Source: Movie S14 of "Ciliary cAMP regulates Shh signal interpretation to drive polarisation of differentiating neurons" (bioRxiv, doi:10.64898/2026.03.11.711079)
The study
The authors use live imaging of chick embryo spinal cord slices to test how primary cilium and Shh signalling relate to the actin cytoskeleton and polarisation of newborn neurons.

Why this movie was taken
It is part of the baseline description of actin in untreated differentiating neurons around axon initiation. Neural tubes were electroporated in ovo, with Neurogenin-2 added to promote differentiation, then sliced and cultured. GFP-GPI (green) marks cell membranes; F-Tractin-mKate2 (magenta) marks filamentous actin, and overlap looks white. Left panel: merge. Right panel: F-Tractin-mKate2 alone in false colour, apparently dark blue for low and red for high signal. Other labelled cells may be in view. Methods give widefield stacks of 40-50 planes, 1.5 µm apart, every 5 min for actin; how the stack is displayed is not stated. The printed clock runs 0:00 to 3:30, read as h:min. No scale bar is visible in the two frames supplied, and tissue orientation is not labelled in them.

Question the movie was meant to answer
Where is F-actin in the neuron, and how do its distribution and the cell's shape change over time?

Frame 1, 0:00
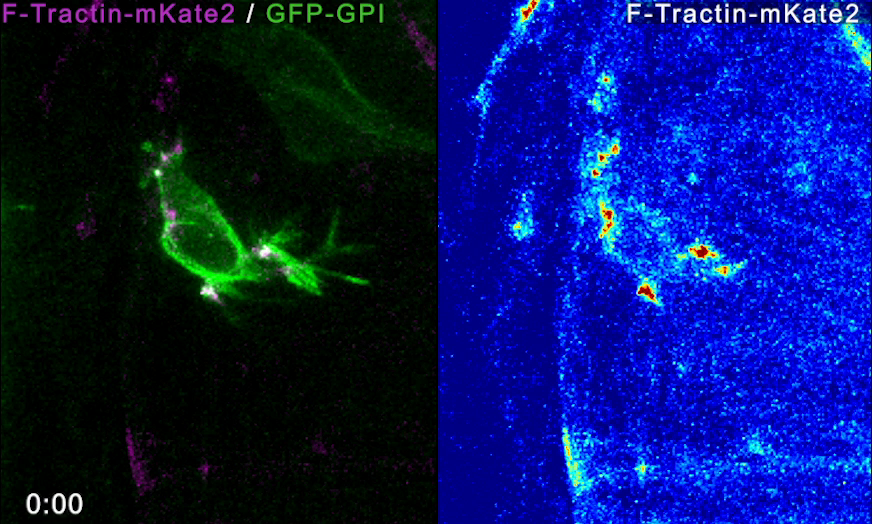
A newborn spinal cord neuron is remodelling its surface around the time it chooses where to grow an axon. Neurons born in the chick neural tube are known to withdraw their apical attachment, settle near the basal side and send out an axon. Neurogenin-2 pushes cells into this programme. Actin polymerisation drives protrusions outward, while myosin pulling on actin can retract them, so where filaments gather shows where the cell may be reshaping or anchoring its edge. GFP-GPI outlines the membrane and F-Tractin reports filamentous actin; the movie asks whether actin accumulation shifts as the neuron changes shape.

The neuron is already asymmetric. Its soma tapers toward one end and holds a rounded, membrane-poor region that is probably the nucleus. From the opposite end, a spray of fine, filopodia-like processes and a broader protrusion reach into the tissue, away from a faint edge that may be the basal surface. F-actin is concentrated in discrete patches: at the base of and along this protrusion, beside a smaller protrusion under the soma, along one flank, and near the tapered tip. The longest fine processes carry little detectable F-Tractin, perhaps because they are too thin. No process can yet be called the axon; persistence and elongation would be the test.

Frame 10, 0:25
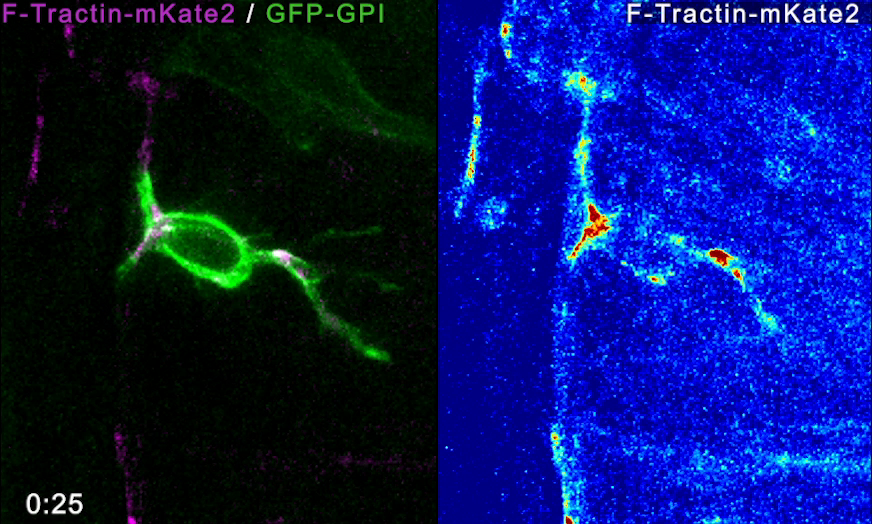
The neuron has turned a broad spray of protrusions into a few defined processes. The tapered soma shortens and draws in around the probable nucleus, and by 0:15 the protrusion under it is gone, while the inward-reaching process narrows and lengthens. F-actin first gathers at the base of this process (0:05), then spreads along it. At 0:20 patches mark its neck and shaft behind a flattened, growth-cone-like tip, and by 0:25 the tip is slender. Probably contractile actomyosin narrows the shaft while polymerisation advances the tip, though myosin is not labelled here.

A second actin focus builds on the side facing the possible basal edge from 0:20. By 0:25 it sits at the junction of two short arms running opposite ways along that edge, perhaps anchoring the soma or starting new outgrowth. F-Tractin continuing beyond the upper arm lacks clear membrane label and may belong to neighbours. Both the inward process and these arms remain axon candidates. In this tissue newborn neurons also withdraw an apical process to the soma before the axon grows (PMC7252506), so the inward process could be its remnant, although lengthening is not simple withdrawal.

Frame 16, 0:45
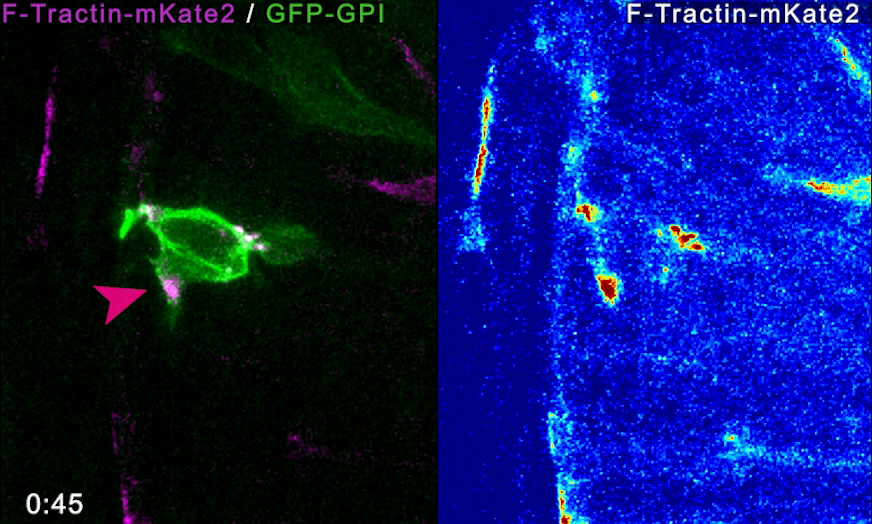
The neuron withdraws most of its long inward process and shifts its actin-rich protrusive activity to the side near the possible basal edge. The inward process is still long and thin at 0:30, but by 0:35 only a stub and faint fragments remain, and by 0:45 a broad, dim lobe with actin puncta at its neck. This weakens its case as the axon, although part of it may have left the imaged depth. The two opposed arms also prove transient: the lower is nearly lost by 0:30, the upper by 0:35.

F-actin drops sharply at the basal corner at 0:35. A small focus on the soma's lower flank at 0:30 is followed there by a band, as a broad membrane sheet with little F-Tractin appears beside it. At 0:40 a dense focus sits nearer the basal side, at the base of this protrusion, and by 0:45 it lies within it while the sheet narrows. The basal corner is not abandoned: part of its F-actin returns at 0:40, and a short new arm grows there by 0:45. The patch along the flank may travel, or filaments may disassemble and re-form; five-minute sampling cannot separate these. Actin probably consolidates the new protrusion, now another axon candidate.

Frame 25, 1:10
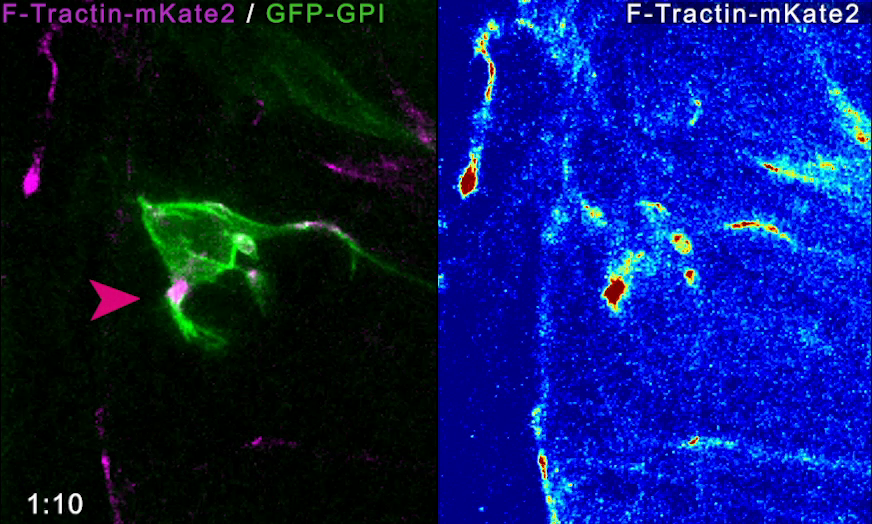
The neuron now maintains two competing outgrowths, regrowing the inward process while extending the newer one beneath the soma. The inward lobe branches at 0:50 and by 1:00 has become a thin process, which reaches further still by 1:10. Its F-actin sits as one focus at the neck at 0:50, appears further out along the shaft at 0:55, 1:00 and 1:05, then thins into a weaker strip, having shifted outward by nearly half a soma length. This could be an actin patch moving outward, as actin waves do in cultured neurons, or local assembly and disassembly.

Beneath the soma, F-actin runs at 0:50 as a strip from the basal corner down the flank into the other process, which then narrows and loses most of its F-Tractin by 1:00. A focus rebuilds at almost the same place at 1:05 and is large by 1:10, as the membrane beyond lengthens and splays and the soma tapers toward it. F-actin thus concentrates behind the advancing tip, where it probably braces or contracts the neck. Basal-corner actin fades after 0:50, while short, changing protrusions arise beside the inward process. Neither long process is yet clearly the axon.

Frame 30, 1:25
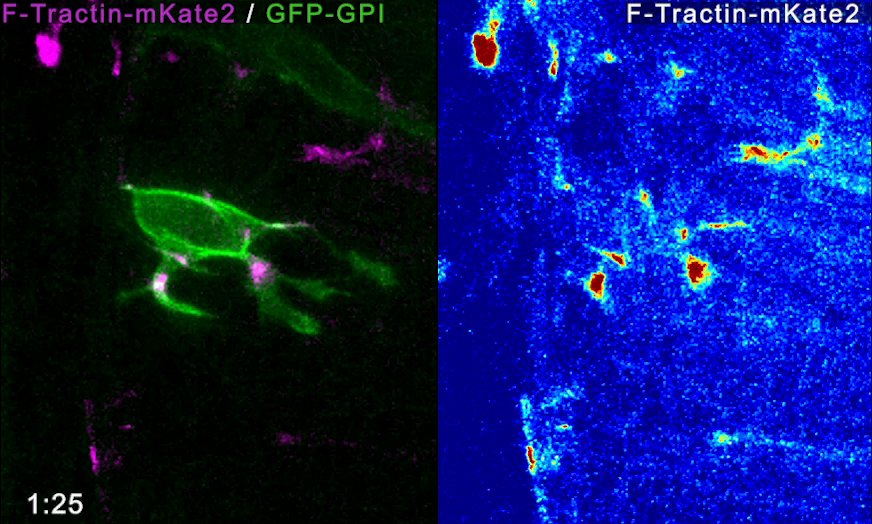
The neuron is now running three outgrowths, and none has won. The two on its lower side have F-actin concentrated near their bases, while the inward process carries it along the shaft. The process beneath the soma shortens and then re-extends: its large actin focus, marked by the arrowhead, stretches at 1:15 and appears as two by 1:20, one at the soma and one further out, while the membrane beyond shortens to a stub. By 1:25 the inner focus has weakened, and the outer one gives rise to a bright, curved process pointing inward and a fine one toward the possible basal edge. The focus may therefore mark a contractile neck that becomes a branch point, and its presence does not simply predict advance.

At the soma's inner lower corner, a small focus grows strongly by 1:20 as a dim sheet widens, then resolves into finger-like lobes by 1:25. Actin probably builds this outgrowth. The older inward process loses shaft F-actin and its far end dims, perhaps partly through leaving focus. The soma relaxes its downward taper into a smooth spindle, while a short basal-corner arm appears at 1:15 and fades.

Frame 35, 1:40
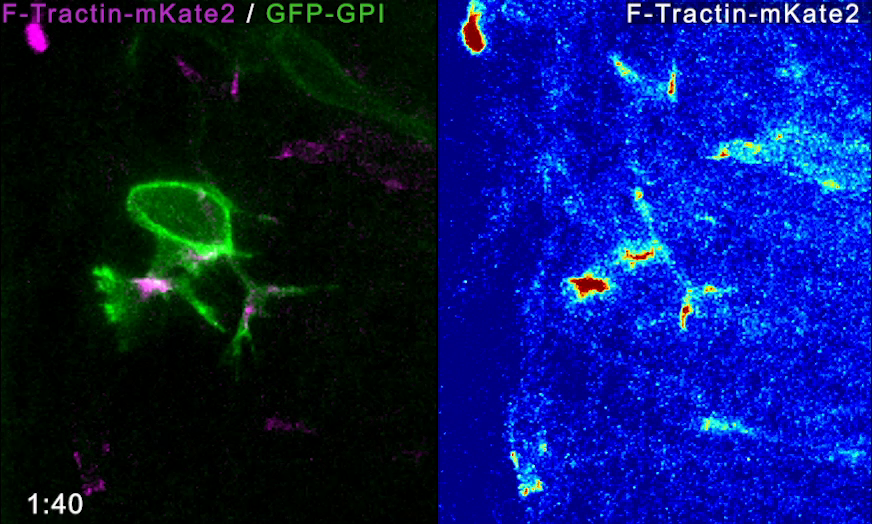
The neuron drops its older inward process and puts its protrusive effort into the two outgrowths on its lower side. The inward process loses shaft F-actin by 1:30, and only a faint stub and fragment remain at 1:40, though some may have left focus. The soma draws in its corner nearest the possible basal edge and rounds into an oval, probably as tension from that side and the inward process relaxes.

At the inner lower corner, the lobes give way to one narrow process by 1:30. Its F-actin focus appears progressively further out, then sits at a branch point at 1:35 and weakens and spreads into the branches by 1:40. Beneath the soma the outgrowth keeps expanding around a persistent focus: one branch points inward, and a broad, ruffled membrane sheet opens toward the possible basal edge by 1:40, while a second actin band forms along the soma's underside. The sheet itself has little F-Tractin, so dense actin again marks the neck, probably bracing or contracting it. The axon remains undecided.

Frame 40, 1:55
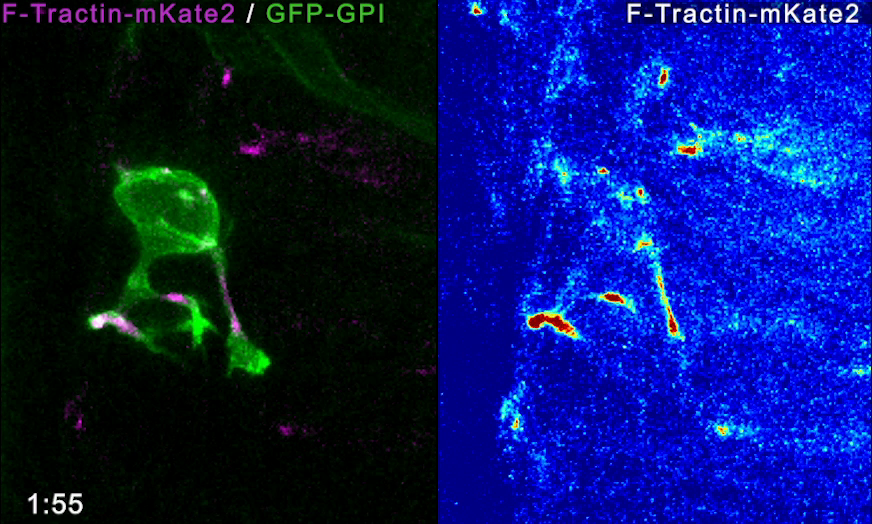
The neuron consolidates its inner lower process into the most axon-like outgrowth so far. The process loses its side branch by 1:45, then straightens and lengthens. By 1:55 its tip has swelled into a growth-cone-like lobe with little F-Tractin. Actin from the soma's underside is concentrated at the process's corner at 1:45 and 1:50. That focus then weakens as a continuous strip fills the shaft, densest just behind the lobe. Filaments may move outward or assemble locally, probably holding the shaft narrow while membrane spreads at the tip.

Beneath the soma, the single actin mass has split by 1:45, giving each of two branches its own focus. The ruffled sheet sends out fine filopodia, then collapses by 1:50 into a compact foot. Actin reaches that foot's far end, so dense actin is not confined to necks. The inner branch splays by 1:55, and the soma is drawn into a stalk above both. An upper basal-corner arm, actin-rich at its base, peaks at 1:50 and retracts, so the neuron is still testing other directions.

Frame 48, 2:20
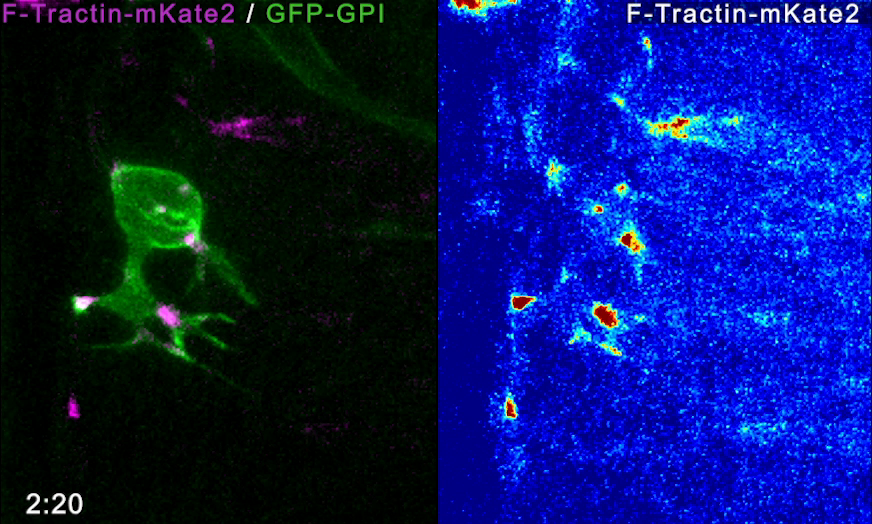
The neuron empties and thins the inner lower process, which had looked most axon-like, while the stalk beneath the soma and its foot persist. At 2:00 the process still has an actin-filled shaft, and its lobe has sent out a fine filopodium. By 2:05 the shaft is thin and actin-poor while the lobe narrows beside the stalk's inner branch; by 2:15 only a faint strand remains between soma and lobe. Losing the filaments probably weakened the shaft, though the tip overlaps that branch, so its fate is unclear.

The stalk briefly holds an actin focus at 2:05 and 2:10, then widens as the focus disappears, perhaps as cytoplasm enters. Its foot compacts actin into a cap near the possible basal edge and sends a short membrane lobe along that edge at 2:10 and 2:15, which is lost by 2:20. The inner branch keeps a dense focus from which several fine branches fan out by 2:20, while a long, thin neighbouring process shortens or fades. Actin also rebuilds at the soma's inner lower corner as new processes emerge there, so that site remains competent to grow.

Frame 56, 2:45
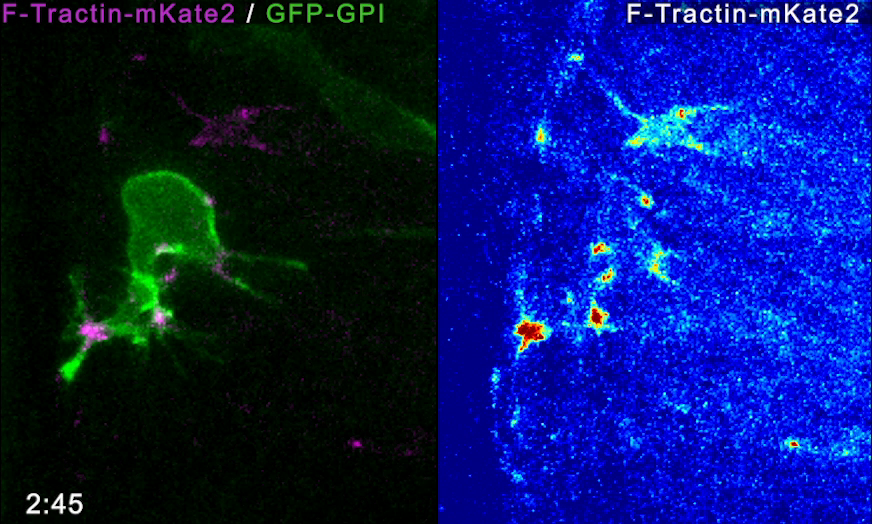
The neuron shifts its actin and membrane toward the foot near the possible basal edge while its inner branches lose ground. The foot's actin cap at the edge is gone by 2:25, when a focus lies further back at a junction with fine arms, one of them reaching along the edge. By 2:30 the actin is in smaller patches and that arm has a swollen tip; by 2:35 it is thin. Actin then reconcentrates into a focus at the junction that roughly doubles between 2:35 and 2:40, as a dim opposite arm appears. At 2:45 the arm along the edge has a bright, actin-poor lobe again, opposite the weaker arm. The focus probably anchors or braces the branch point; similar paired arms collapsed earlier, so this is not yet an axon.

The stalk's inner branch carries actin strips at 2:30, then shortens as they compact into one focus by 2:40, consistent with contraction, leaving mostly faint filaments. At the soma's inner lower corner, a lobed process becomes slender by 2:35 and persists beside a second one while its basal focus weakens. The soma broadens into the stalk, perhaps as its contents move toward the foot.

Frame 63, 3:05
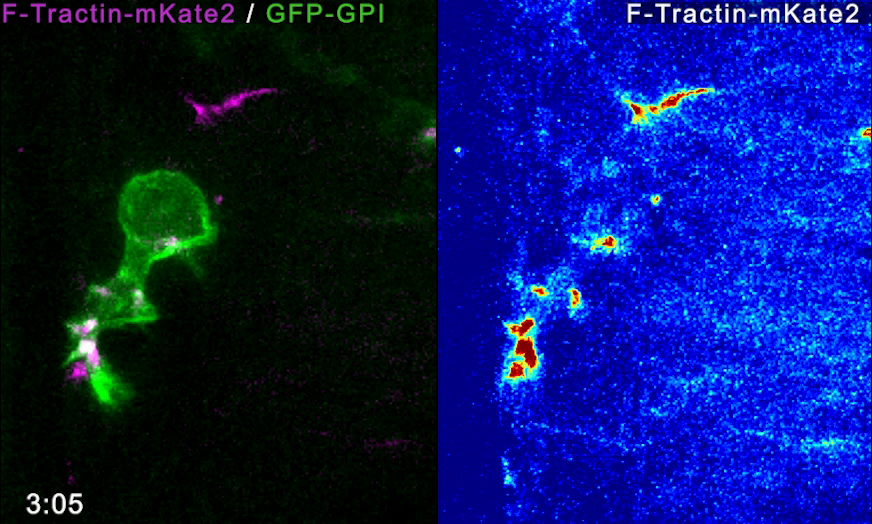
The neuron commits more membrane and actin to the arm growing along the possible basal edge, now its strongest axon candidate. The foot's actin focus stretches into this arm at 2:50 while the opposite arm dwindles. By 3:00 the arm's tip has spread into a ruffled, growth-cone-like lobe, with two dense actin foci forming its neck. At 3:05 the lobe is narrower and angled inward, and actin has extended into several patches behind and beside it. F-Tractin there has about doubled since 2:45, although one patch beside the lobe lacks clear membrane label and may belong to a neighbour. Probably polymerisation pushes the tip while the dense neck anchors it or transmits tension.

The soma's inner lower corner keeps one long, actin-poor process, which swings from pointing inward to lying parallel to the basal edge by 3:00, then is largely lost by 3:05. As it goes, the angular soma rounds up, consistent with released tension. The stalk's inner branch recovers briefly: it fans out again at 2:50, then condenses into a pointed sheet with smaller actin patches. A focus where soma meets stalk strengthens through 2:55 and disappears by 3:00, and a weaker one forms along the underside.

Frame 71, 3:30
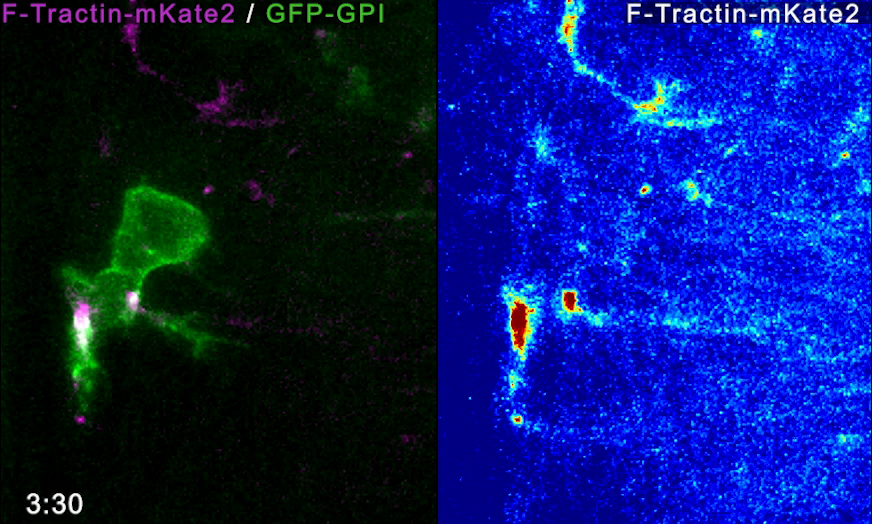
The neuron keeps investing in the arm along the possible basal edge, which remains the strongest axon candidate as the movie ends, but its tip makes little further advance. By 3:10 F-actin has spread through its thin shaft. At 3:20 it is concentrated behind the tip lobe, with another patch at the foot and little between. A large focus then builds at the arm's base by 3:25 and lies in the proximal shaft by 3:30, while the distal focus fades and the tip narrows. This fits either repeated patches moving outward or local assembly and turnover. The distance from soma to tip stays near two soma lengths from 3:10, so the arm lengthens mainly because its junction draws toward the soma and the stalk shortens, probably under tension. Small patches beside and beyond the tip lack clear membrane label and may belong to neighbours.

The inner branch splits, then resolves into one longer process with actin at its neck, so it is still a competitor. The soma-corner process is faint at 3:10, extends by 3:20 and is gone by 3:30. The soma's underside loses its actin focus, leaving F-actin mainly at outgrowth bases and necks, but no irreversible axon commitment is visible.

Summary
A newborn neuron chooses a growth direction by building, testing and dismantling protrusions while it redistributes F-actin among them. At 0:00 the tapered cell extends a spray of processes inward, away from a probable basal edge. The inward process withdraws at 0:35, regrows by 1:00 and is almost gone by 1:40. An actin band at 0:35 is followed by a new process beneath the soma; it shrinks and recovers but is present at every later time point, becoming the stalk that carries the final arm. A rival at the soma's inner lower corner looks most axon-like at 1:55 but is emptied of F-actin and reduced to a strand by 2:15. The stalk's foot concentrates actin by 2:45 and extends an arm along the edge, which reaches its greatest extent by about 3:10 and then holds it to 3:30. Polymerisation probably drives protrusion, while actomyosin contraction shapes necks and aids retraction, though myosin was not labelled. The main direction of growth therefore changes, while one early, actin-marked site persists; irreversible axon commitment is not visible.

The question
F-actin is concentrated in a few changing foci, mostly at the bases, necks and branch points of outgrowths and sometimes along shafts. It is weaker around most of the soma, and many spread tips have little F-Tractin (0:00, 1:10, 1:40). Many foci form, split or fade within 5–15 minutes, but the one beneath the soma is continuous from 1:05 to 1:40. Meanwhile the soma changes from tapered to triangular, oval, then stalked, and the main outgrowth shifts from inward to along the edge (2:45, 3:30). The movie answers this clearly for one cell's actin distribution and shape, but only partly for their relationship: foci accompany both growth and retraction, and axon identity is unconfirmed.

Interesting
1. The focus the authors mark from 0:35 to 1:20 becomes established beneath the soma, where the stalk and final arm develop. From 0:45 to 1:40 it stays near one place, nearly vanishing at 1:00 and returning. It could mark a favoured site about two hours before the arm dominates. Confidence is moderate for the site's persistence, low for cause, because other foci failed. Local actin disruption there, then tracking to a confirmed axon, would test this.

2. Actin patches appear progressively further along shafts behind actin-poor tips. In the inward process the shift is about 0.7 soma lengths in 30 minutes (0:45–1:15), probably several times slower than the 2–3 µm/min of actin waves in cultured hippocampal neurons, where waves did not boost net elongation (PMC5741660); no scale is given here. Shifts in the final arm (3:10–3:30) likewise accompany little tip advance. Confidence is moderate for the pattern, low for transport. Imaging every few seconds with photoactivated actin would separate movement from local reassembly; a cytoplasmic volume marker would check for thickness effects.

3. The last dominant arm follows the probable basal edge, as extending axons do in another untreated movie of this study, while inward processes were lost. Laminin contact orients axon emergence and prevents multipolar exploration in zebrafish retinal ganglion cells (PMC3087191); this neuron explores for hours beside the edge, so contact alone may not suffice. Confidence is low: earlier arms along the edge collapsed (0:25–0:35), and tissue orientation is unlabelled. Laminin labelling, integrin blockade and comparison across many neurons would test it.

